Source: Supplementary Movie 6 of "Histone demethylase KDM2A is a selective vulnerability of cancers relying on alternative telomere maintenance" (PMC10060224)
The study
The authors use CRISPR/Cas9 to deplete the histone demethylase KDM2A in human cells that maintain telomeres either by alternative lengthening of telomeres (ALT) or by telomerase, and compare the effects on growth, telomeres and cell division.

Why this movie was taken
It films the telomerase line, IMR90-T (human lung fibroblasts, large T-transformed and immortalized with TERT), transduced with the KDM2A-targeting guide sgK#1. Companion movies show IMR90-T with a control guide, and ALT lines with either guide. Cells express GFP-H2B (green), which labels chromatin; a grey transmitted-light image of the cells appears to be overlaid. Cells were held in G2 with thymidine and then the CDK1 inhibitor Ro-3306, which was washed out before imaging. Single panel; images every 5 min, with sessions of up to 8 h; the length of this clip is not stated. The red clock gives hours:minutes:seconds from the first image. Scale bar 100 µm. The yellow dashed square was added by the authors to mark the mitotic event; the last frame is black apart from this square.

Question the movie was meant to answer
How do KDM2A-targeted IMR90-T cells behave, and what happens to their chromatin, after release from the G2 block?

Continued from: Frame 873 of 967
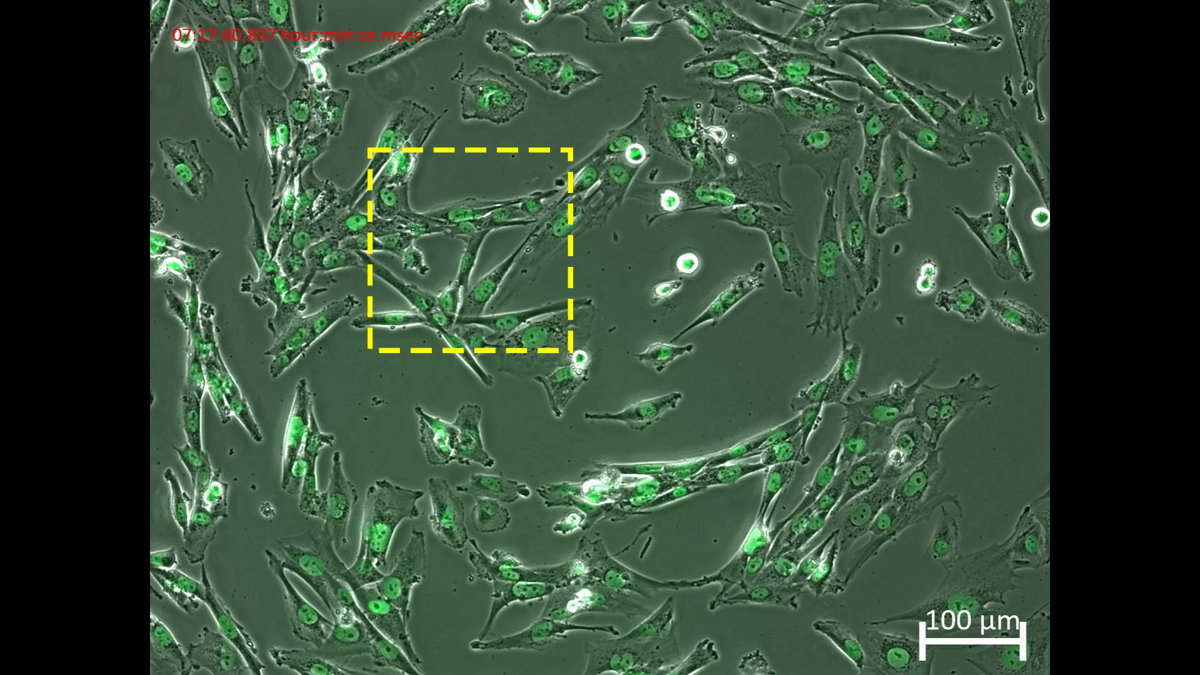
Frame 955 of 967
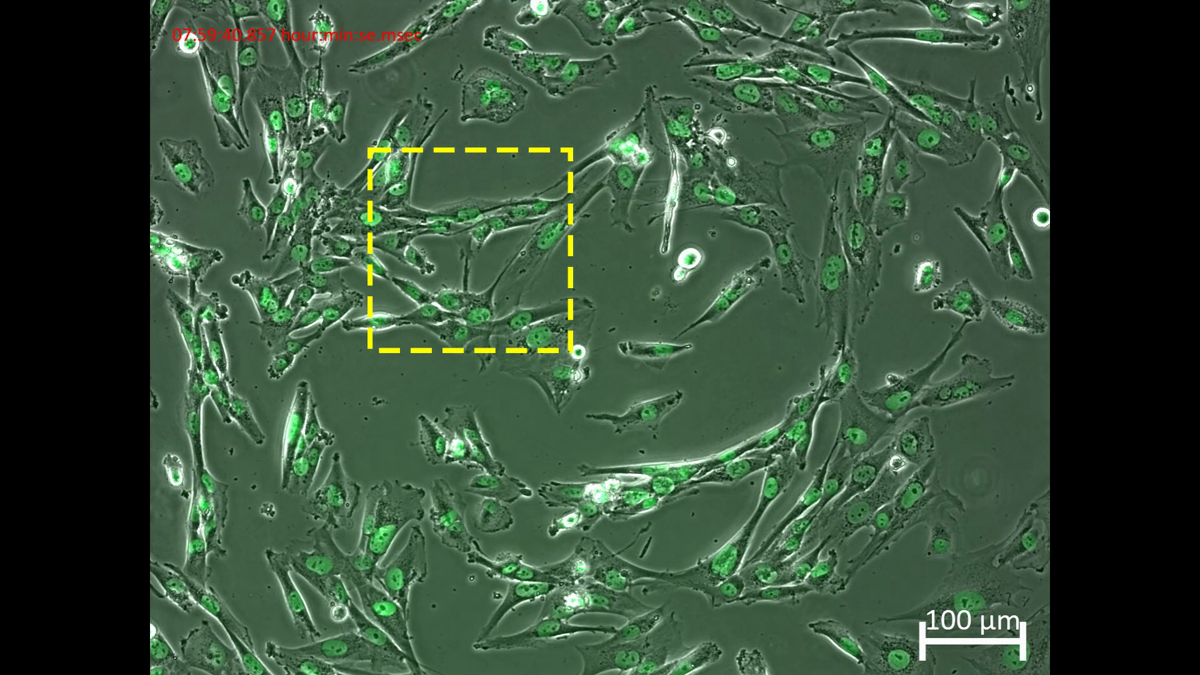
One cell dies after a very long mitosis as the eight-hour session ends. A sphere to the right of the marked group's upper corner had held condensed, undivided H2B since about 0:30. It blebs at 7:20, its H2B signal falls about fourfold by 7:23, and by 7:44 only a thin, refractile streak with traces of H2B remains. That fits apoptosis from mitosis, known to follow prolonged mitotic arrest in other cells [PMC5278668]; respreading would have kept its nucleus.

The corner sphere keeps a single condensed mass until about 7:44, then becomes a ragged cluster with probably two H2B masses by 7:59. Late cytokinesis after roughly 140 minutes is likely. The pair to the right of the central gap instead merges into one ragged body by 7:59, so it may become binucleate.

The sphere in the central gap also appears paired, but its small partner was already nearby, so this is probably contact. The cell with large H2B beside the long chain flattens around its nucleus undivided, weakening my suggestion of mitotic entry. Meanwhile, a spindle-shaped cell at the left edge rounds up.

Within the marked group, one cell retracts its long tail by 7:25, but nuclei stay interphase-like. Division clearly persists with the KDM2A guide.

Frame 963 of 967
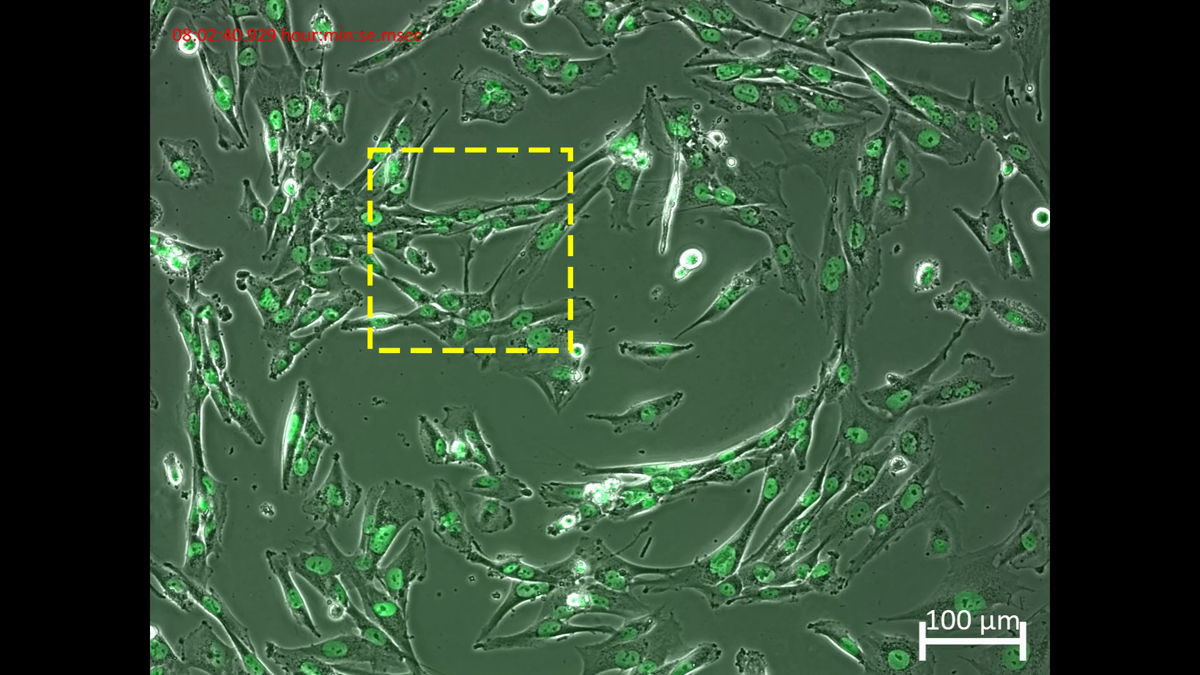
The cells hold the state they had reached, with no new division in the last three minutes on the clock (8:02:40). At the marked group's upper corner, the ragged cluster still seems to hold two H2B masses rather than drawing back into one. This mildly supports late cytokinesis, but the overlap is too close to show whether chromatin was shared equally. Beside it, the refractile streak left by the cell that held condensed H2B for hours has not spread or regained a nucleus, which keeps death the best explanation. The sphere in the central gap stays round against its small partner, so its fate remains open. Near the right edge, a bright cell beside the fibroblasts becomes slightly more compact, which could be early rounding or just a brief contraction.

The marked cells remain flat, with H2B in separate, mostly oval nuclei and nucleolar gaps, consistent with interphase after mitosis. Over eight hours, this telomerase-positive population has therefore mostly divided and re-attached despite the KDM2A guide, with some mitoses lasting hours, a few daughter pairs merging and at least two cells probably dying. Whether that matches unedited cells, and how complete KDM2A loss was, this movie alone cannot show.

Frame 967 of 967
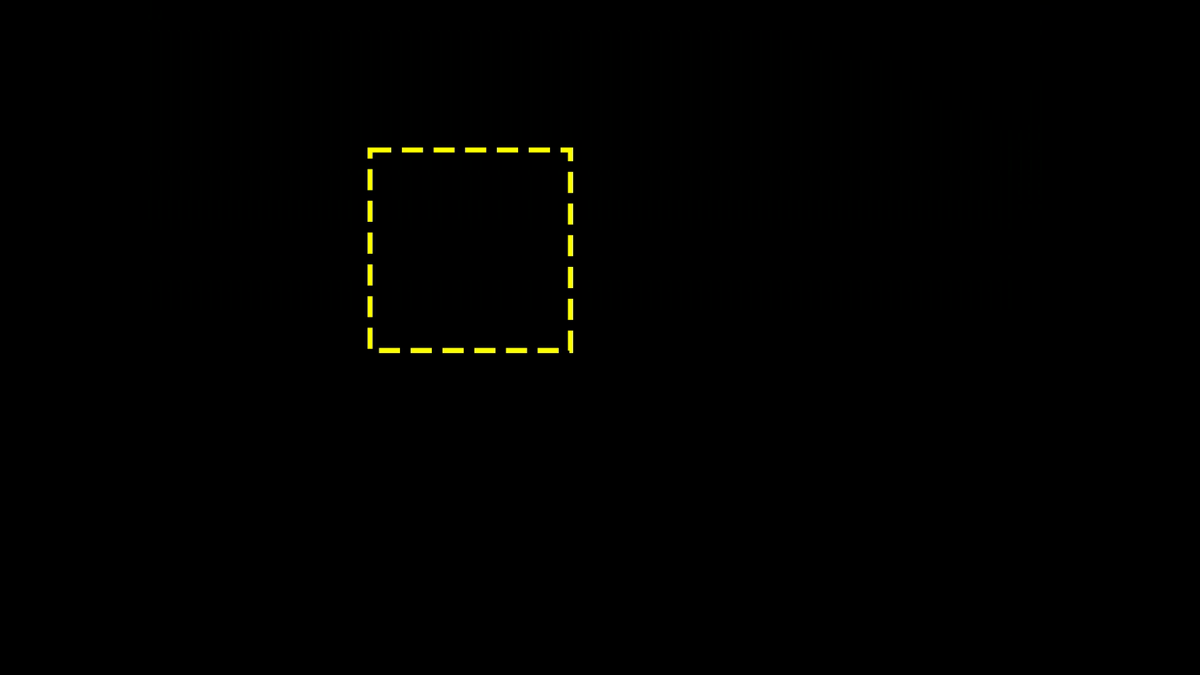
The recording has ended, so the black frame says nothing about the cells: the H2B signal and the cell bodies vanish together, which is not death or chromatin loss.

The last cell state is therefore the one at 8:02:40. Most fibroblasts, including those in the marked group, had spread again around separate, interphase-like nuclei. The guide-treated telomerase-positive population could thus reactivate CDK1, align its chromosomes, satisfy the spindle checkpoint and complete cytokinesis. Some cells held their plates for hours before doing so, and a few stayed round with their fate open.

There are exceptions. Several daughter pairs drew back into one outline, and an isolated spread cell above the marked group and another to its left hold lobed or clustered H2B. Failed cytokinesis or missegregation could produce these, but so could overlapping nuclei, weak attachment after the drug block, or the loss of p53 and RB control under large T. Only a comparison with the control-guide and ALT movies can show whether KDM2A loss contributes.

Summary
Ro-3306 washout lets CDK1 drive these large T/TERT fibroblasts from G2 into mitosis. APC/C-Cdc20 then permits chromatid separation and lowers CDK1 activity, so cells can pinch in two and re-attach. The movie shows H2B and cell shape; the regulators are inferred from other work.

Early rounding was mixed: many blebbed cells re-spread by about 20 minutes, while others condensed their H2B. Plates were visible outside the marked group from about 0:11 and inside it by about 0:26. The first clear division came at 0:38. Marked cells divided at about 1:00, 1:32 and 2:20, and one at about 3:26 after three hours at a plate. Daughters often blebbed, then most flattened around interphase-like nuclei, but a few pairs drew back into one outline. Late divisions continued past seven hours. Two cells probably died, one from 4:02 and one at 7:20 after almost seven hours with condensed H2B.

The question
Largely answered at this resolution. KDM2A-targeted telomerase-positive cells condense their chromosomes, align them at a plate, separate them, divide and mostly re-attach. H2B passes from bars (frames 25–61) to paired sets (frames 79, 121, 187, 277, 751) to separate, interphase-like nuclei (frames 577–727). In most of the clear anaphases measured, the two sets carried nearly equal H2B signal, and I saw no obvious chromatin bridge. There is thus no general mitotic arrest or gross failure of segregation.

Some cells did stay in metaphase for hours. In the companion control-guide movie of the same line, a simple automated count of rounded cells gave similar persistence: 19 were followed for at least three hours, against 17 here. The long rounding is therefore not evidence of a KDM2A effect, although each movie is a single field and fates were not compared. Small chromosome losses, and KDM2A loss in individual cells, cannot be judged.

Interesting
First, time at the plate varied widely: some cells took under 45 minutes, others about three, over four and nearly six hours. Condensed H2B throughout shows that the delay lay within mitosis, so slow spindle-checkpoint silencing is likely. The control count points to the drug block, imaging or this line rather than the guide. Confidence is high for the durations, low for the cause. Add an MPS1 inhibitor, and compare unsynchronized cells.

Second, several daughter pairs merged after anaphase, one in the marked group at about 2:11 that still shared an outline with two H2B masses at 5:26. In human fibroblasts, abscission stalls without adhesion and early furrows can regress [PMC5823655], so weak attachment may explain it. Confidence is moderate. Follow a membrane marker and septin or CEP55 on stiff fibronectin, with both guides.

Third, an isolated cell above the marked group held lobed or clustered H2B by 2:53 and still did at 6:05. Failed cytokinesis, missegregation or overlap could explain it. Confidence is low. Track lineages in confocal stacks with centromere counts, comparing guides.

